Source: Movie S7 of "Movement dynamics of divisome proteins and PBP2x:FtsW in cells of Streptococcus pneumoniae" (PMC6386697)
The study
The authors tag cell division and peptidoglycan synthesis proteins in the ovoid bacterium Streptococcus pneumoniae (unencapsulated D39 derivative) and film them in live cells to measure whether and how each one moves during division.

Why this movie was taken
It is part of a comparison of FtsZ with proteins that anchor or stabilise its filaments. It most likely shows strain IU10035, expressing GFP-FtsA from the native chromosomal locus; FtsA is the membrane anchor of FtsZ. The paired movie, S6, most likely shows EzrA-mNeonGreen; the frames carry no protein label, so the two could be swapped. Single greyscale panel: white is the fluorescent fusion protein, and cell outlines are not shown. Live, untreated cells on an agarose pad, imaged by TIRF microscopy, which lights only a slice about 100-150 nm deep at the coverslip. One frame per second, printed clock 0 to 179 s. Scale bar 1 µm.

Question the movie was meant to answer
Where in the cells is this protein found, and does its signal move or change over three minutes?

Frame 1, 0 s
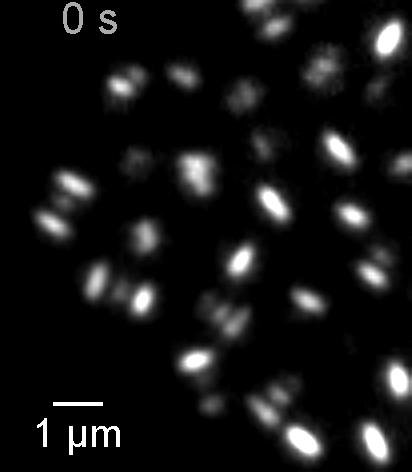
The pneumococcus is an ovoid cell that builds its wall near midcell, where treadmilling FtsZ filaments organise the division machinery. The tagged protein, most likely FtsA, tethers those filaments to the membrane through an amphipathic helix; EzrA, the alternative, is also a membrane-bound FtsZ partner. In earlier work, MapZ guides FtsZ, FtsA and EzrA from the septum in nascent rings that become the equators of the daughters (PMC8687745). The experiment asks whether this protein stays in place or travels with the filaments, within rings or between sites.

At this moment about half the cells hold the protein in one compact band, up to about 0.8 µm long, consistent with the coverslip-facing arc of a ring across the cell. Others look late in division: two strong parallel bands, 0.9-1 µm apart, flank a weak central spot. I read this as two loaded daughter equators and a septal remnant, although a narrowed septum also lifts away from the thin TIRF slice and so looks dimmer. Several cells show faint, patchy signal instead, perhaps sparse filaments in nascent rings or cells lying tilted. Band brightness differs widely, so the population is probably unsynchronised. One frame cannot show movement.

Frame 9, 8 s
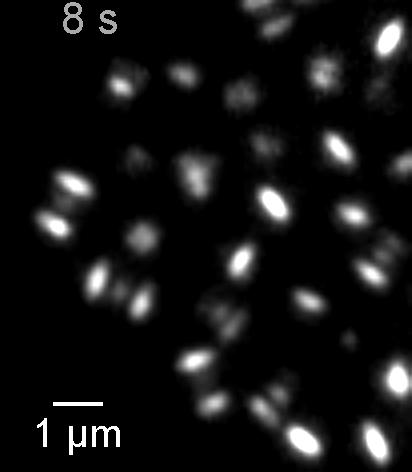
The rings hold their positions while the protein within some of them redistributes over seconds, as expected if it rides on turning-over FtsZ filaments. The clearest case is a weak spot beside a bright ring near the bottom: it stays faint for about 3 s, then brightens and lengthens into a band by 8 s. In one late-dividing pair, a compact daughter band also stretches along its own axis, while the weak septal remnant between the two daughters persists.

Other work finds FtsA and EzrA moving with treadmilling FtsZ at roughly 30 nm/s in pneumococcal nascent rings (PMC8687745), or about 0.25 µm in 8 s, so filaments could plausibly sweep into the thin lit slice of a ring on this timescale. Local recruitment or slight cell tilting could do the same. An isolated rounded patch brightens early, then dims and spreads after about 5 s, so gain is not universal. The brightest bands barely change, but their signal is clipped at the display maximum and their filaments probably overlap, so movement inside them could go unseen. No protein visibly travels between division sites.

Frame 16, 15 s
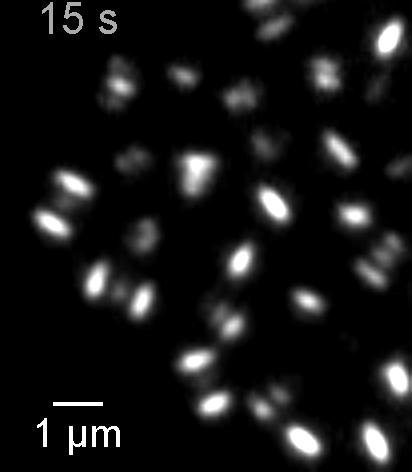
The rings keep exchanging protein within fixed division sites, and gains and losses now occur side by side. The band near the bottom that began to fill by 8 s goes on brightening and lengthens from about 0.5 to 0.6 µm, so that site is loading. The outer band of its right-hand neighbour instead shrinks to a compact spot by 13-15 s. A nearby weak ring condenses from about 12 s into a brighter, shorter band, while the rounded patch thins into a faint, off-centre crescent, perhaps part of a tilted ring. One isolated dim spot, seen from about 8 s, holds until about 13 s and is gone by 15 s, by disassembly or by leaving the lit slice.

In the right-hand three-band cell, a patch enters one outer ring at about 10 s and slides some 0.1 µm along it, while the strongest band dims. In a diffuse cell at upper centre, a patch slides similarly at about 20 nm/s. Both fit filaments moving round a ring, and neither crosses to another site. The middle bands stay steady in these cells, which argues against a shared focus drift, although individual cells could still tilt. The septal remnants persist.

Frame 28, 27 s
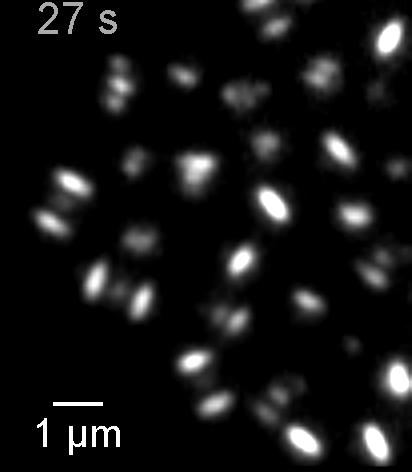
Sparse assemblies now travel along their rings while the middle bands stay put, as expected if the protein follows short, moving FtsZ filaments. In the right-hand three-band cell, the patch that entered one outer ring at about 10 s crosses the cell at roughly 27 nm/s, reaches the far edge by 24 s and fades there, as if passing out of the lit arc. The flank patch in the upper-centre cell makes a similar crossing, about 0.3 µm at 22 nm/s, by 23 s. Both speeds are close to those reported for FtsZ treadmilling.

Near the bottom, the band that had condensed by 15 s stretches, then dims. From about 21 s a faint third band, visible in the first seconds, reappears beyond its neighbour. The three lie parallel, only about 0.4 µm apart, so I now read them as one cell, probably a septal ring with nascent rings beside it. In the upper-left cell, diffuse patches on both sides of a central band sharpen into discrete spots.

The off-centre crescent rounds up, then becomes a band roughly perpendicular to its original axis by 27 s, through filaments moving around a tilted ring or the cell rocking. The isolated dim spot returns by 17 s in place. No protein is tracked between rings.

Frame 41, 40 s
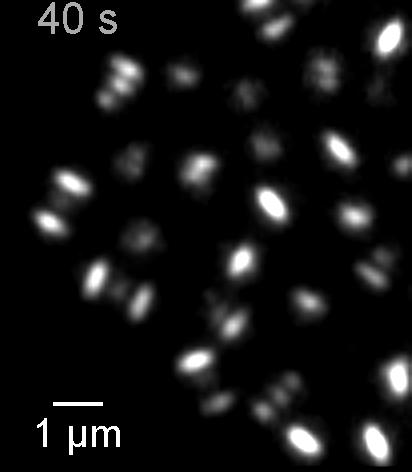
The sparse rings keep remodelling in place, and the clearest case, the three-band cell at upper left, now argues for movement within each ring. Its two outer bands blur by about 31 s, then reform: one becomes the cell's brightest band, the other a compact spot. They reappear shifted roughly 0.15 µm along their rings in opposite directions, while the middle band keeps its place and tilt. Simple cell rotation should have turned that band too, so filaments moving independently in two nascent rings, or new local assembly, fit better. The bottom three-band cell sharpens into three aligned spots, which supports reading it as one dividing cell.

A well-formed ring is not necessarily static, which qualifies my earlier contrast: in the late-dividing pair near the bottom, one daughter band shrinks from about 31 s and is dim by 40 s, while its sister stays bright. Uneven filament coverage passing through the lit arc could explain this, as could tilting of that daughter alone. Several diffuse patches fade without any visible transfer to neighbouring sites.

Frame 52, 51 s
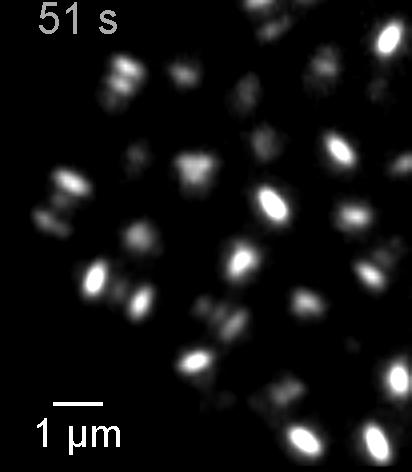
Daughter rings now look unevenly filled, with filament-rich and filament-poor stretches probably passing through the lit arc. In the lower left-hand late-dividing cell, one daughter band dims until about 44 s, is a short segment near one end at 46-47 s, then brightens and lengthens by 51 s. At about 30 nm/s this 7-10 s dip would represent a gap of roughly 0.2-0.3 µm, which is plausible. Its sister is not steady, however: it brightens over the same seconds, by about a fifth from 40 to 46 s. It then stays bright as the first recovers, so a simple seesaw tilt explains only part of this.

In the neighbouring pair, a daughter band fades and breaks into two weak spots beside a persistent sister. The band already failing at 40 s is almost gone. Uniform bleaching cannot explain recovery or such unequal sisters; net disassembly or tilting of single daughters remains possible.

The bottom three-spot cell loses one outer spot after about 47 s, but only after that spot has slid some 0.15 µm to the edge of its ring at about 20 nm/s. In another cell, three parallel assemblies appear, and the outermost likewise slides about 0.2 µm. This looks more like filaments leaving and entering the lit arc than dissolving. I see no transfer between sites.

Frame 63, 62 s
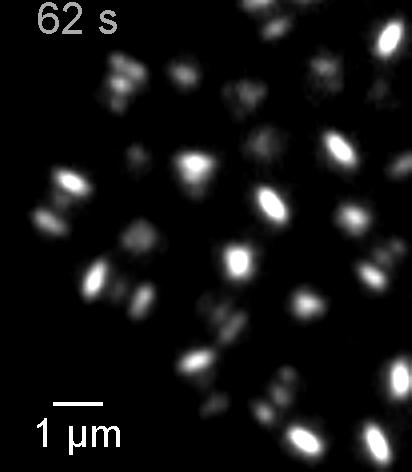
The rings are refilling stretches that had emptied, which suggests filament supply around the circumference cycles within sites that persist. Two daughter bands I thought might be disassembling return in place. The one nearly absent at 51 s, across from a bright sister, reappears as a spot by about 55 s and becomes a short, dim band. The one that had broken into two spots is weakest near 56 s, then is continuous again by 62 s. This weakens net disassembly for both, though rocking of single daughters remains possible.

The bottom three-spot cell shows the clearest travel so far. Its upper outer assembly slides steadily across the cell, about 0.28 µm in 10 s, or 27 nm/s, near the reported treadmilling rate, while the middle assembly holds. The lost lower spot returns weakly by 55 s at the end where it vanished. A second patch then lights up near the opposite end at 59-61 s as the first fades, so a new filament patch has probably replaced the old one rather than slid across. Whole-cell rolling should not leave one ring sliding while the other swaps patches.

Elsewhere, a dim band contracts to a spot at 55 s and re-extends within seconds. I see no transfer between sites.

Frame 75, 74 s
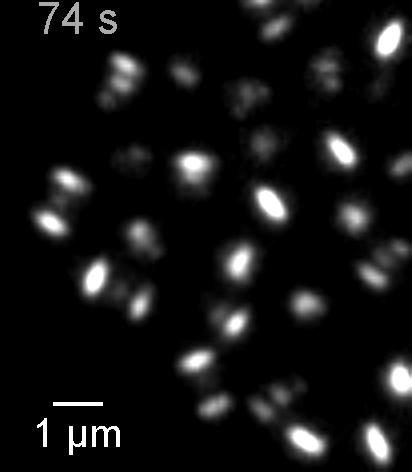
Sparse daughter rings keep gaining filament coverage through a repeated sequence, local concentration followed by spreading along the ring. Near the bottom, the dim daughter band that had returned by 62 s condenses into a bright compact spot at 66-68 s, then lengthens into a stronger band by 74 s while its sister stays steady. A dense filament patch entering the lit arc and spreading probably explains this better than uniform recruitment.

In the upper left-hand late-dividing pair, one sister dims as the other brightens. Seesaw rocking could produce that, but the brightening band first shortens at 66 s and then lengthens, suggesting internal rearrangement too. The bottom three-spot cell's upper outer assembly fades at one end of its ring at 63-64 s, and weak signal appears about 0.3 µm away at the other end by 66 s. That is too fast for treadmilling, so a fresh patch entering the lit arc fits better than one patch travelling. The middle assembly holds.

A very bright central assembly also changes, from a blocky patch to an oblique band, so high density does not always mask remodelling. Nothing visibly crosses between sites.

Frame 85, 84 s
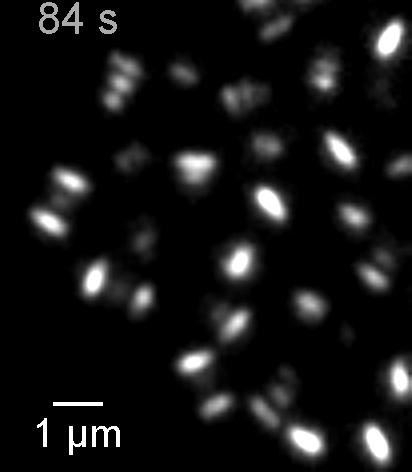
Protein coverage is evening out in some nascent rings while it drains from others, as expected if filaments pass through each site independently. In the upper-left three-band cell, the strongest outer band weakens and stretches while the opposite, sparse one condenses into a spot, leaving three similar assemblies by 84 s. The middle band holds, which argues against whole-cell tilting.

In the bottom three-spot cell, the lower outer spot lengthens late into a full band. The faint upper assembly now lies about 0.3 µm back along its ring, opposite to its last shift. I cannot tell reversal from a new filament patch replacing the old one; FtsZ filaments can treadmill either way around a ring.

A rounded patch at left stretches, then fades almost completely, while a diffuse cell at upper centre gains a bright flank assembly from about 81 s. Two rounded assemblies at right narrow into oblique bands, through filament alignment or cell rocking. Most dense rings barely change, and no transfer between sites is visible.

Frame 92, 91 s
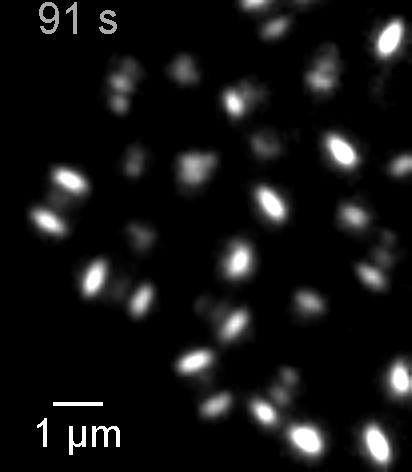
Filaments appear to concentrate in some nascent rings while thinning in others. In the upper-centre cell, the flank assembly slides about 0.14 µm along its ring at some 20 nm/s, draws into a bright compact spot by 88 s, then lengthens slightly by 91 s. The cell's total signal also rises, and the rest stays diffuse with no streak linking the two, so filaments arriving around the ring, perhaps with local recruitment, fit better than transfer.

The bottom three-spot cell's lower band shortens into a brighter focus, as if dispersed filaments bunched together. In the upper-left cell, the former strongest outer band nearly fades while the opposite spot shifts about 0.15 µm along its ring, also roughly 20 nm/s, and the middle band holds its place.

The broad central patch dims and loses its bright edge, while a rounded assembly nearby hollows into a crescent, perhaps a tilted ring with uneven coverage. The left patch that had nearly vanished stays faint but still marks the same place, so its site is probably not dismantled. Dense rings look steady.

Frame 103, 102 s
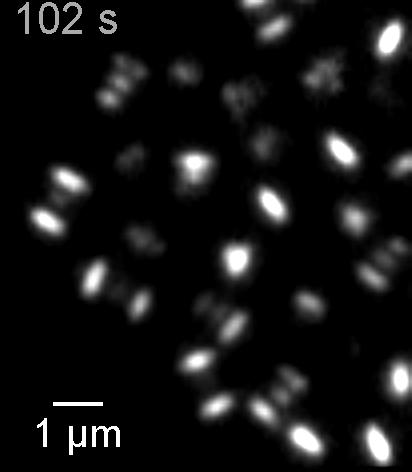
Nascent rings are passing filament patches around their circumference while the sites themselves stay put. The upper-centre flank assembly completes its sequence: the bright band lengthens and dims from 93 s, then breaks into weak parallel pieces by 102 s. Its earlier gain was therefore transient, probably dispersal or passage out of the lit arc.

Three other cells now show travel at once. In the right-hand three-band cell, the outermost spot moves about 0.2 µm across the cell in 10 s and brightens, near the reported treadmilling rate, while the middle assembly holds. In the upper-left cell, the lower spot has turned back: after shifting one way until 91 s, signal now runs the other way along the same ring at about 25 nm/s, so this ring probably carries filaments of both polarities. The bottom three-spot cell's upper assembly spreads into a band and its peak moves about 0.15-0.2 µm. Middle assemblies barely move, so whole-cell rotation is a poor explanation, though rolling would be hard to see in an evenly filled ring.

The broad central patch regains its bright edge, and the earlier oblique assembly becomes blocky again, so these changes reverse, by filament rearrangement or cell rocking. Dense rings look steady, with no visible transfer between sites.

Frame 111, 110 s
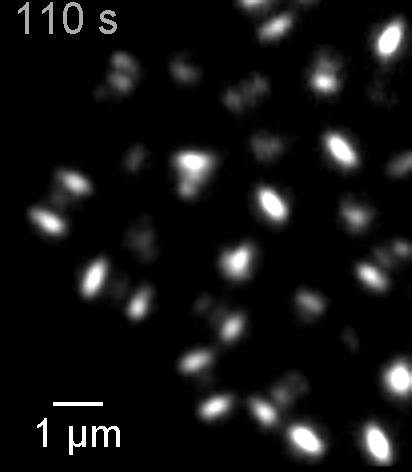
Protein is bunching into compact assemblies in some cells while other sites empty. The clearest case is the patchy cell at upper right: scattered pieces about 0.8 µm across give way to an oblique band by 105 s, then a bright focus at 107-110 s, with weak signal left on one flank. The cell's total signal rises by about half in 6 s, so bundling of protein already in view is not enough; recruitment, arrival around the ring or cell tilt must add to it.

The broad central patch gains a distinct spot about 0.5 µm from its bright edge from about 107 s, where only haze lay before. It may be a neighbouring nascent ring loading, but the signal between them is continuous, so exchange cannot be excluded.

In the upper-left cell, the lower spot keeps sliding at about 25 nm/s to the edge of its ring and nearly vanishes there, as if leaving the lit arc, while the opposite pieces merge into a band and the middle holds. One daughter band of the lower left-hand pair shrinks to a spot by 105-106 s, then re-extends. Even a bright ring is affected: the upper band of the late-dividing pair near the bottom loses about a third of its signal around 104 s. The bottom three-spot cell's upper band fragments. Most dense rings look unchanged.

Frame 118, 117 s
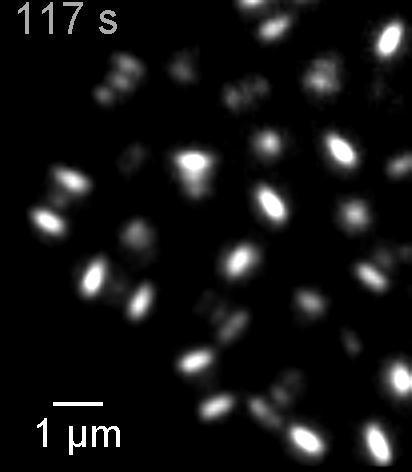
Sparse sites are cycling between bunched and dispersed protein, each on its own schedule. The upper-right cell's bright focus breaks up into patches again by 117 s, so its fast gain was reversible. Meanwhile two diffuse cells, one just below the upper-centre cell and one at left, gain rounded foci, the left one mostly in the last second or two. In the first, the lit signal doubles in about 4 s, which needs recruitment, arriving filaments or cell rocking and not just bundling of what was already in view.

Near the bottom, two compact bands dim as they lengthen, as if dense filament clusters were spreading along their rings; a daughter band in each left-hand pair strengthens instead. The upper-left cell's nearly lost lower spot returns at the same edge of its ring where it faded, restoring three aligned assemblies, so that site persisted.

Beside the broad central patch, the new spot blurs and shifts about 0.15 µm parallel to the bright edge, roughly 20 nm/s. This favours a neighbouring ring with its own moving filaments, though the continuous signal still leaves exchange possible. Most dense rings look unchanged.

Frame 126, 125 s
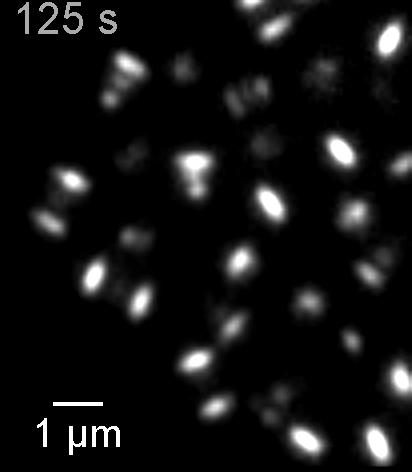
Sparse division sites keep filling and emptying independently, and the foci that bunched by 117 s were short-lived. The focus below the upper-centre cell drains steadily into haze by 125 s, the left one becomes a weak, lopsided patch, and the upper-right patches fade too. Loss over several seconds with no gain next door suggests filaments dispersing or leaving the lit slice, though cell rocking remains possible.

The upper-left cell does the opposite: its lower spot strengthens by 122 s and slides about 0.15 µm along its ring at some 20 nm/s, now away from the edge where it re-entered. Its upper outer band brightens sharply by 124 s, while the middle assembly does neither. Such a fast gain probably needs a dense patch arriving rather than slow recruitment. The bottom three-spot cell's lower band fades steadily as a thin band until about 122 s, then is only a weak spot.

Beside the broad central patch, the blurred satellite condenses into a distinct spot by 124 s, supporting a separate nascent ring; a bridge of signal still leaves exchange open. One daughter band of the upper left-hand pair dims beside its steadier sister. Most dense rings look unchanged.

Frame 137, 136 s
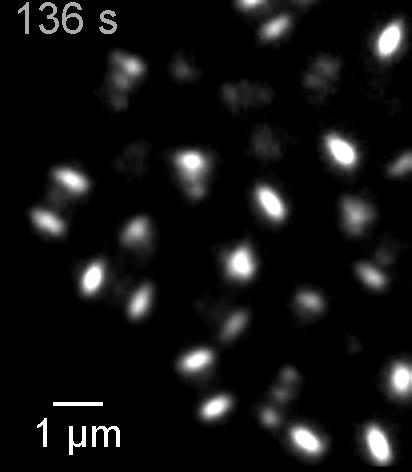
Nascent rings are again losing and regaining protein at persistent sites. In the upper-left cell, the lower spot keeps sliding along its ring at some 20-30 nm/s, from mid-ring at 125 s to the far edge by 132 s, and fades there. It has crossed most of the visible arc since re-entering, the best single case here for a filament patch passing round a ring and out of the lit slice. The upper band, so bright at 125 s, weakens from about 132 s, while the middle assembly stays in place. A seesaw tilt should raise one end as the other falls, and does not produce sliding.

The bottom three-spot cell refills: an upper spot appears by 129 s and brightens by 130 s, then the lower focus recovers, restoring three aligned assemblies. The left patch spreads, then concentrates quickly at 132-134 s into an oblique focus, perhaps as filaments arrive or the cell rocks. An isolated compact spot to the lower right does the opposite, holding until about 130 s and nearly gone by 134 s.

The satellite beside the central patch dims but persists. The upper left-hand pair's weaker daughter band recovers beside its steady sister. Most dense rings look unchanged, with no visible transfer between sites.

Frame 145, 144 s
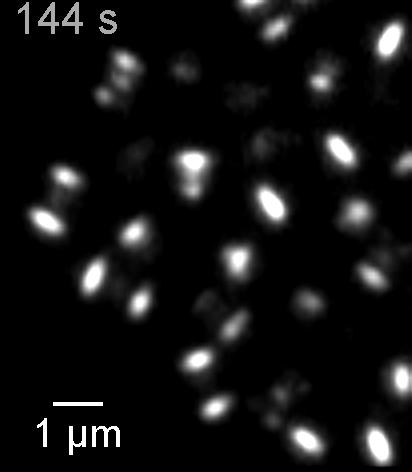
A fresh filament patch seems to replace the one that left, in the upper-left cell. The lower assembly lingers weakly at the edge of its ring until about 137 s, spreads into haze at 138-139 s, then a compact spot builds about 0.3 µm away, near the opposite edge, from 140 s. The change of place takes only 2-3 s, too fast for treadmilling at about 30 nm/s, so a new patch entering the lit arc fits better than one patch sliding. The middle assembly holds.

The upper-right cell's haze forms an oblique streak, then a bright focus at one flank within about 3 s, again faster than treadmilling alone should allow. The bottom three-spot cell empties: its upper spot is lost by about 140 s and the lower weakens.

The two left-hand pairs behave differently. In the lower one, a daughter band dips at about 138-140 s and returns brighter beside a steady sister, probably a gap followed by a dense patch. In the upper one, a band loses about a third of its signal by 142 s and recovers little, while its sister brightens, so seesaw rocking could contribute. The satellite by the central patch strengthens from 141 s, supporting a persistent second site, although bridging signal still leaves exchange open. Most dense rings look unchanged.

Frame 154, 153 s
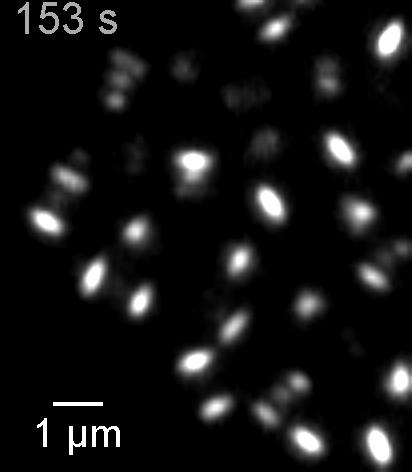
Both outer rings of the bottom three-spot cell refill within seconds of each other, probably as filaments regroup at sites that had never been dismantled. Their protein is a faint lattice until about 148 s. By 150 s the upper assembly has brightened, and it then condenses to a spot, while the lower one gathers into a band by 152-153 s. The middle assembly stays weak. A seesaw tilt would not raise both ends, though rolling of the cell could contribute.

In the upper-left cell, the outer band lengthens and fades. The lower spot widens, looks split at 150 s, then concentrates about 0.25 µm along its ring, so patch replacement fits at least as well as one sliding patch. In the upper left-hand pair, one daughter band drops further, to about half its level at 134 s, while its sister is near its brightest; separate turnover or seesaw tilt could do this.

The satellite by the central patch dissolves into haze after about 147 s, and the upper-right focus relaxes into two weak parallel bands. Near the bottom, one band strengthens as haze beside it fades; no streak links them, so tilt or independent exchange remains likelier than transfer. Most dense rings look unchanged.

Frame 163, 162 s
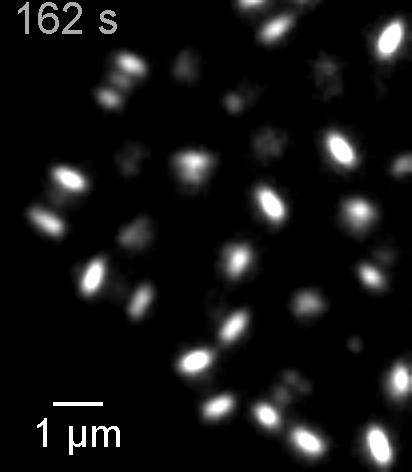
Dense daughter rings also lose coverage. In the upper left-hand late-dividing pair, the sister that was brightest at 153 s dims and looks thinner from about 159 s, while its partner, sparse at 153 s, strengthens from 156 s into the brighter band. The weak septal remnant stays in place and no streak crosses it, so separate filament turnover in each ring fits. Seesaw rocking fits too, since clipping could hide an earlier decline in the bright sister.

Two cells argue better for movement within rings. In the upper-left cell, the upper band condenses from 158 s, while the lower spot blurs, then re-forms by 162 s about 0.15 µm along its ring, near 20 nm/s. In the right-hand three-band cell, a patch slides about 0.2 µm inward from the edge of its outer ring by 158 s, opposite to the travel seen there before 24 s and around 100 s. Treadmilling filaments of either polarity would do this, while the middle bands hold their place.

In the bottom three-spot cell, the upper assembly disperses after 156 s as the lower one bunches into a bright focus. The central patch's bright edge weakens from 159 s and its satellite stays unresolved, so their separateness remains uncertain. Most dense rings look unchanged.

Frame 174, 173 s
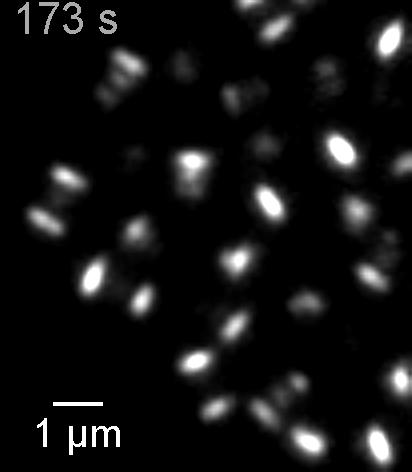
Nascent rings go on cycling between bunched and spread filaments. In the bottom three-spot cell the upper assembly resolves into two spots by 166 s, joins into a band by 169 s, then condenses into one focus, while the bright lower focus lengthens and dims from about 168 s. Seesaw tilt could explain the opposite brightness changes, but not the reshaping along each ring. In the upper-left cell, the upper band likewise splits at 166 s and rejoins as a longer band; the lower spot drains as the middle holds.

The central patch's edge recovers, and beside it a second, parallel band emerges, roughly 0.6 µm away. This strengthens the case for two neighbouring rings, although bridging signal remains. In the lower left-hand pair, the weaker daughter band dips at 164 s, then returns shorter and brighter beside its steady sister. Most dense rings hold, with no visible transfer between sites.

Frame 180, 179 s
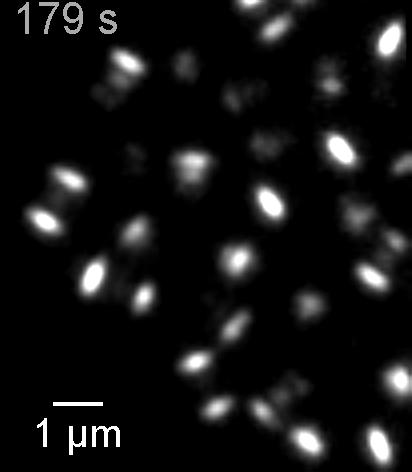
Nascent rings are still losing and refilling at fixed sites as the movie ends. In the right-hand three-band cell, the faint outermost assembly condenses into a short band by 179 s while the opposite outer band also brightens and the middle stays weak, which seesaw tilt would not produce. The bottom three-spot cell loses its upper focus after 177 s as its lower band shortens and brightens. In the upper-left cell, the upper band strengthens from about 175 s as the lower spot disperses.

The sister that had dimmed in the upper left-hand pair brightens again from 176 s, so its loss was reversible. Beside the central patch, the second band now lies closer to the edge and partly merges with it, so I was too confident about two separate rings.

Over three minutes, most division sites persist while patches in sparse outer rings slide in either direction at about 20-30 nm/s, consistent with a partner riding on treadmilling FtsZ. Middle bands neither slide nor flicker, but they fade by a third to three quarters, as a septum handing over to daughter sites might. The densest rings are clipped, so movement there stays hidden, and I saw no clear transfer between sites. This behaviour alone cannot distinguish FtsA from EzrA.

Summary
Pneumococci gather FtsZ filaments and their membrane-bound partners into rings, where division and wall synthesis occur. Throughout 0-179 s, about half the cells hold the tagged protein in a single band at a nearly fixed site, while late-dividing cells hold it mainly at two daughter equators. Sparse outer rings remodel constantly, and patches slide along them: in the upper-left cell (83-91, 94-109, 114-132 and 153-168 s), the right-hand three-band cell (10-24, 96-112 and 147-158 s) and the bottom three-spot cell (37-46, 52-62 and 96-105 s). Speeds are about 20-30 nm/s, and direction differs between passes of one ring. Daughter bands dip and recover (44-51 and 51-62 s).

FtsA and EzrA are reported to move with treadmilling FtsZ at about 30 nm/s in nascent rings (PMC8687745), which explains these slides. Jumps of 0.3 µm in 2-3 s (64-66 and 137-140 s) are more likely one patch replacing another, and rapid gains, such as 102-108 s, need recruitment, arriving filaments or rocking. Middle bands and septal remnants keep their place but fade steadily.

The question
Largely answered for sparse rings. The protein occupies division rings, daughter equators, weak septal remnants and some diffuse patches (0 s). It moves along nascent rings at treadmilling-like speed, in both directions, while middle bands stay in place. Cell rocking is unlikely to be the main cause: rings in the companion movie identified as MapZ, a stable ring protein, fluctuate less than the most active outer rings here, although that movie is dimmer. Patch replacement can still mimic travel, the lit slice hides most of each ring, and the densest rings are clipped, so their apparent steadiness says nothing about internal motion. I saw no clear transfer between sites. Without an FtsZ label the movie cannot prove co-movement. It cannot distinguish FtsA from EzrA, which are reported to behave alike.

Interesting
1. All seven middle bands and septal remnants I could measure fade by about 30-75%, smoothly and without the flicker of outer rings, while several outer bands gain. Septal FtsZ is known to decline as daughter sites load (PMC8687745), so this may be handover. The fading is clear, its cause is not: bleaching, septal retreat from the lit slice and possible brightness correction of the movie could contribute, and a few other dim sites fade too. Photoconverting septal protein and imaging whole cells would test relocation.

2. Some sites change lastingly. Near the bottom, one is almost empty at 51 s but a strong band at 102, 136 and 179 s; in a neighbouring three-band cell, two weaker bands are lost by 179 s. Rings may switch between sparse and dense states. I am moderately sure of the changes, less of a switch. Longer 3D imaging with FtsZ co-labelling would test it.

3. Sister bands in three late-dividing cells, the two left-hand pairs and the one near the bottom, move apart steadily by about 65-80 nm (7-9%), roughly 25-30 nm per minute, while distances between neighbouring cells show no common expansion. Wall synthesis between daughter equators probably drives this. Confidence is fairly high in the separation, less in the cause. A membrane marker, with and without wall-synthesis inhibition, would test it.

